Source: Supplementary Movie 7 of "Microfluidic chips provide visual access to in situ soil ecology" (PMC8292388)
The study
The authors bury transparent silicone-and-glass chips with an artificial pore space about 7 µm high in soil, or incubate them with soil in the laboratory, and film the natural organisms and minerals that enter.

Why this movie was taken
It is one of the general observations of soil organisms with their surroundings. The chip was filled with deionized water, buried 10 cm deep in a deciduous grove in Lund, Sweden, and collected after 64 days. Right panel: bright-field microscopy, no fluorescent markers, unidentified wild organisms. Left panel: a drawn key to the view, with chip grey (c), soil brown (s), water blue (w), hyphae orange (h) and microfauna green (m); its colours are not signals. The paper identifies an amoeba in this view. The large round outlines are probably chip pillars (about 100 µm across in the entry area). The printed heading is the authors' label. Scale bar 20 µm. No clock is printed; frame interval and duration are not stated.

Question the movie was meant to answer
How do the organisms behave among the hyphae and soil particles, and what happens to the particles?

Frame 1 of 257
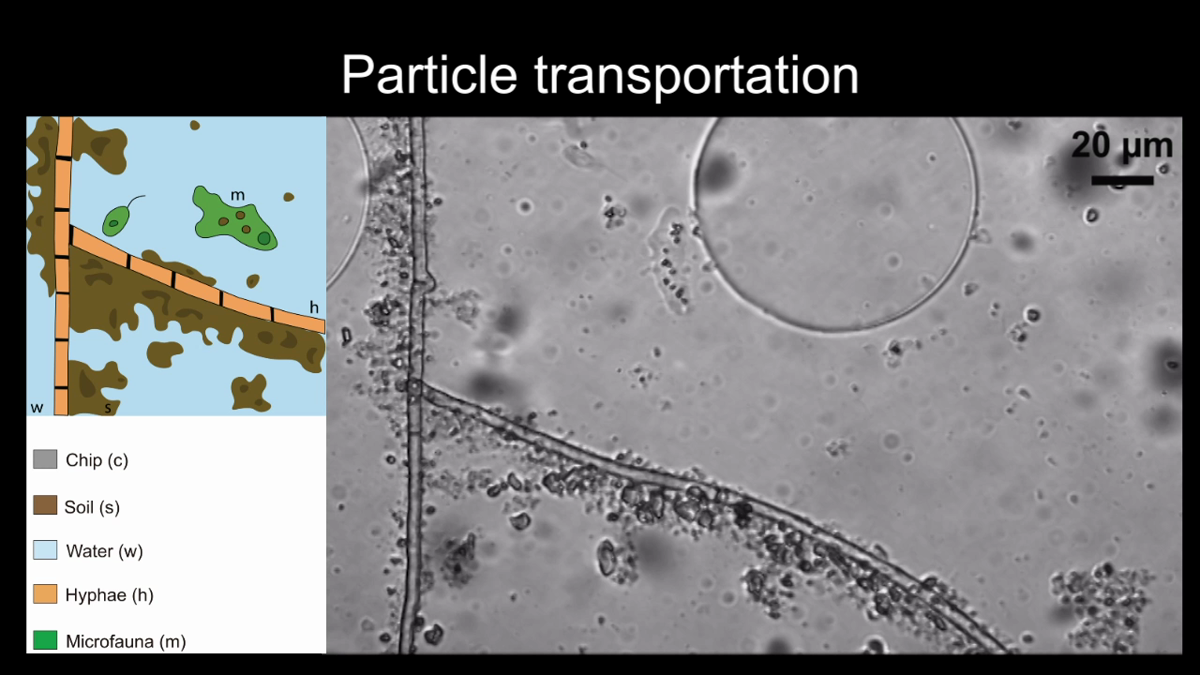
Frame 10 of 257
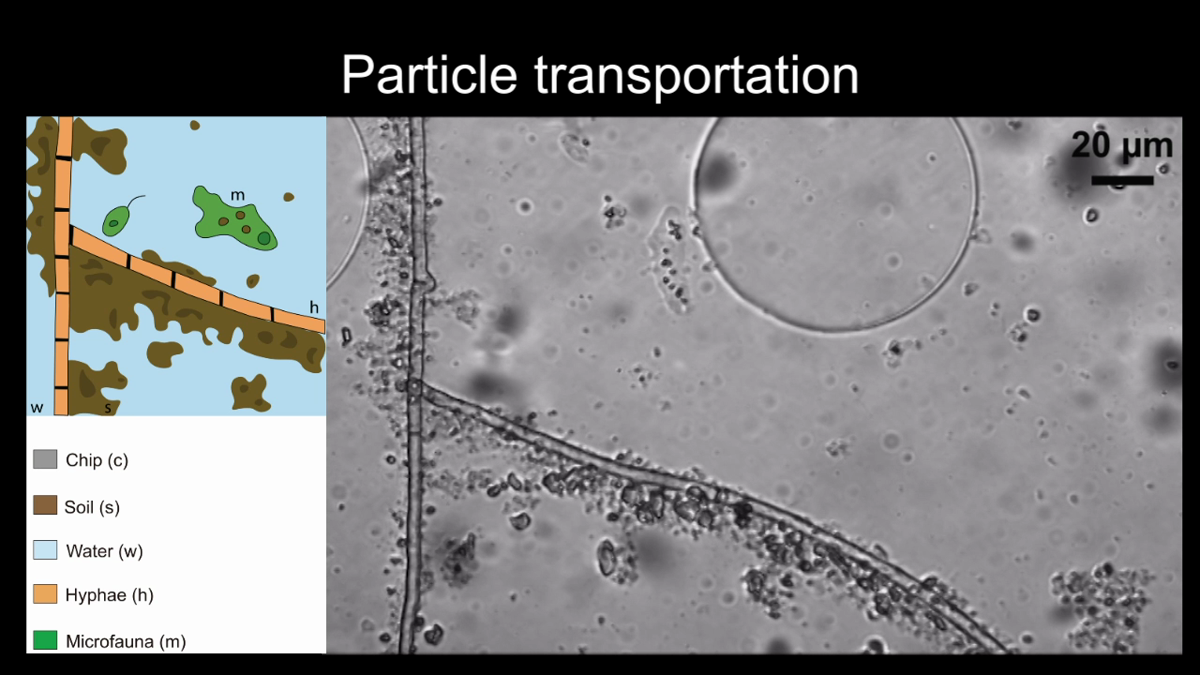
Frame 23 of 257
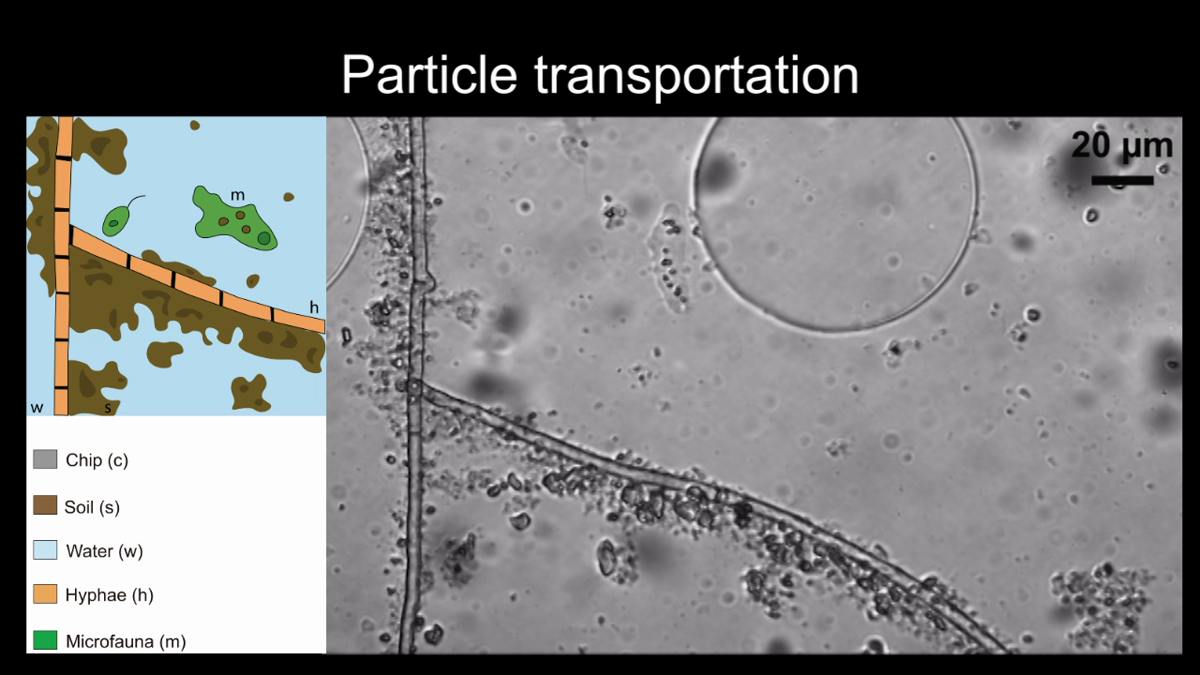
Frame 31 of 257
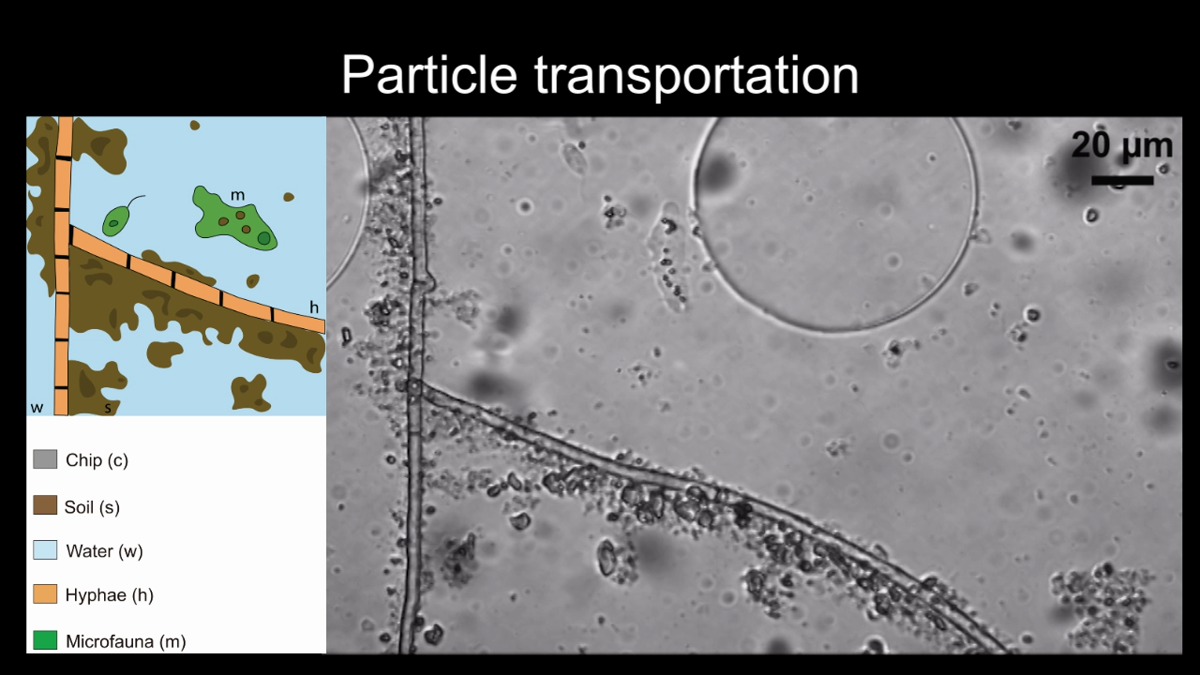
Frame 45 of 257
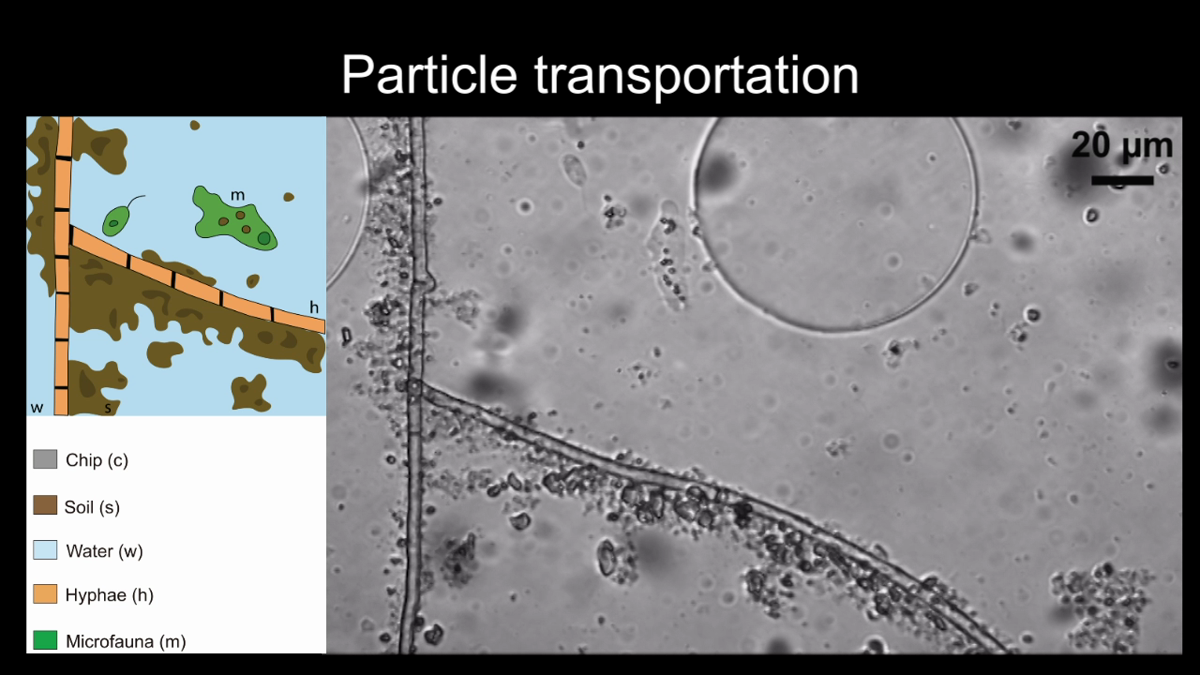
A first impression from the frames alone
Grains follow the amoeba at a distance with no visible contact. Seen: several grains creep 4-7 µm in the amoeba's direction, close to the 6.5 µm moved by its rear, while particles lying among and ahead of them stay fixed. They keep moving in frames 172-223, when the front has stalled but the rear still draws in, so their motion goes with the rear rather than the lobe. One lagging grain hops about 0.6 µm around frames 201-211, like an adhered grain pulled free. Established: some amoebae leave trailing filaments or adhesive surface material. Inference: thin elastic threads or a slime sheet transmit rear retraction over roughly a cell length, so a small amoeba could move soil well outside its body. The background names particle transport but no remote link.

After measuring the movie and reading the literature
Grains trail a soil amoeba without visible contact
Behind one crawling soil amoeba, six tracked grains starting about 22-30 micrometres from its tail crept 4-7 micrometres in roughly its direction while particles among them stayed still, and one clearly snagged grain later caught up, as if held in something invisible and elastic; whether the amoeba itself pulls them was not tested.

What could not be tested comes first. There is one amoeba in one movie; the three other movies opened show no comparable amoeba. Nothing was cut, stained or seeded with beads, and the one available test of coupling was weak. What follows is a confirmed motion with an unproven cause.

The amoeba, loaded with dark grains, crawls up the field. Behind its tapered tail, across 22-30 µm of apparently empty water, lies a patch of loose particles. Its tail moved 6.85 µm. Six of six tracked grains in the patch moved 4.3-6.9 µm upward, five of them within 8 degrees of the tail's direction and one 24 degrees off. Ten of ten reference particles, three inside or beside the patch, moved less than 0.2 µm. A map of all movement shows near-parallel streaks in this zone, and 0 of 48 blobs beside or ahead of the amoeba moved. Drift and compression are excluded.

The grains look held rather than floating. Four measured ones jitter no more than tethered particles elsewhere. One snagged grain fell 0.8 µm behind its neighbour and came back to nearly its old place around frames 199-206; it also tilted. A second shows a smaller version and a third an ambiguous one. A plain stream would not restore a grain's position; an elastic link would. This is inference resting mainly on one grain.

Is the amoeba the puller? For: the zone is in its wake, directions mostly agree, and grains farther from its axis move less. Against: the dark, star and lone grains slow while the tail does not; step correlations with the tail are only 0.06-0.42; the lone grain matches the tail in total but not in timing; the left-hand group does not head for the tail; no thread or membrane appears even after averaging in the moving frame. The reader's statement that motion goes with the rear and not the front is not established. A second, nearly transparent organism carrying the patch is the main rival.

Fig. 1h shows the same hyphal junction with an amoeba partly over the patch's position, and several grains apparently absent. If it was taken earlier, the amoeba may have left this material; the order is not stated and resolution is low.

The paper describes only ingested cargo. Nearest known is Dictyostelium dragging beads stuck to its surface; its retraction fibres are a candidate link. New is only the motion across a visibly clear gap. Laser cutting of the gap, lectin staining and neutral beads would decide.

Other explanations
1) Second, very thin transparent organism carrying the grains (about 25%). For: parallel rather than converging motion, independent slowing, weak step correlation, no visible link to the tail. Against: no outline in high-gain or co-moving averages; grains shear relative to one another.
2) Fluid entrained by the cell or a local stream (about 10%). For: smooth, regional, parallel. Against: grains move 63-100% as far as the rear from 22-30 µm away, and wake flow in a thin gap should fall off steeply (established hydrodynamics; not modelled for this chip); 0 of 48 blobs moved beside or ahead, though these may be glued down; a flow would not return a snagged grain to its earlier offset, but that is clear in only one grain.
3) Independent gliding bacteria (about 6%). For: grain size fits. Against: shared direction in irregular clumps.
4) Flagellate's stirring or trailing flagellum (about 3%): its path lies to the upper left and grains keep a steady course.
5) Stage drift, codec or tracker error (below 1%): ten static controls at 0.01-0.16 µm; repeated frames (177 of 257 unique) affect timing only.

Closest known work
Nearest: PMC6364505 (passages read). Dictyostelium carries microbeads and agar particles larger than itself. Same: an amoeba drags external cargo by unspecific adhesion. Differs: particles were stationary until touched, cargo was attached to the cell surface, laboratory culture. PMC12887596 (passages read): Dictyostelium leaves long thin retraction fibres and migrasomes, some floating off the glass. Same: a possible tether. Differs: vesicles at trail ends stay stationary; no soil grains. PMC8292388 (source, passages and Fig. 1 opened): ingested cargo only. PMC9986612 and PMC6334941 appeared in search results only, not opened. Debris-collecting uroidal filaments are textbook knowledge; my searches did not return a paper showing grains towed by them. Left as new: motion of loose grains across a visibly clear gap behind one wild soil amoeba, with cause unproven.

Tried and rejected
Drift, repeated frames and tracking error: excluded. Field-wide flow: excluded. Step-by-step lock to the rear: tested, weak; the rear's nearly constant speed also leaves little signal, so this neither proves nor excludes coupling. Visible thread or second-cell outline: none found in high-gain, median-subtracted and co-moving averages; a still or fainter strand would be missed. First tracking run returned nothing and was redone. Failed automatic tracks in a check dropped. Moving spots at right, near (910,350) and (1030,400), are a clump rocking and a small swimming cell, not a towed group.

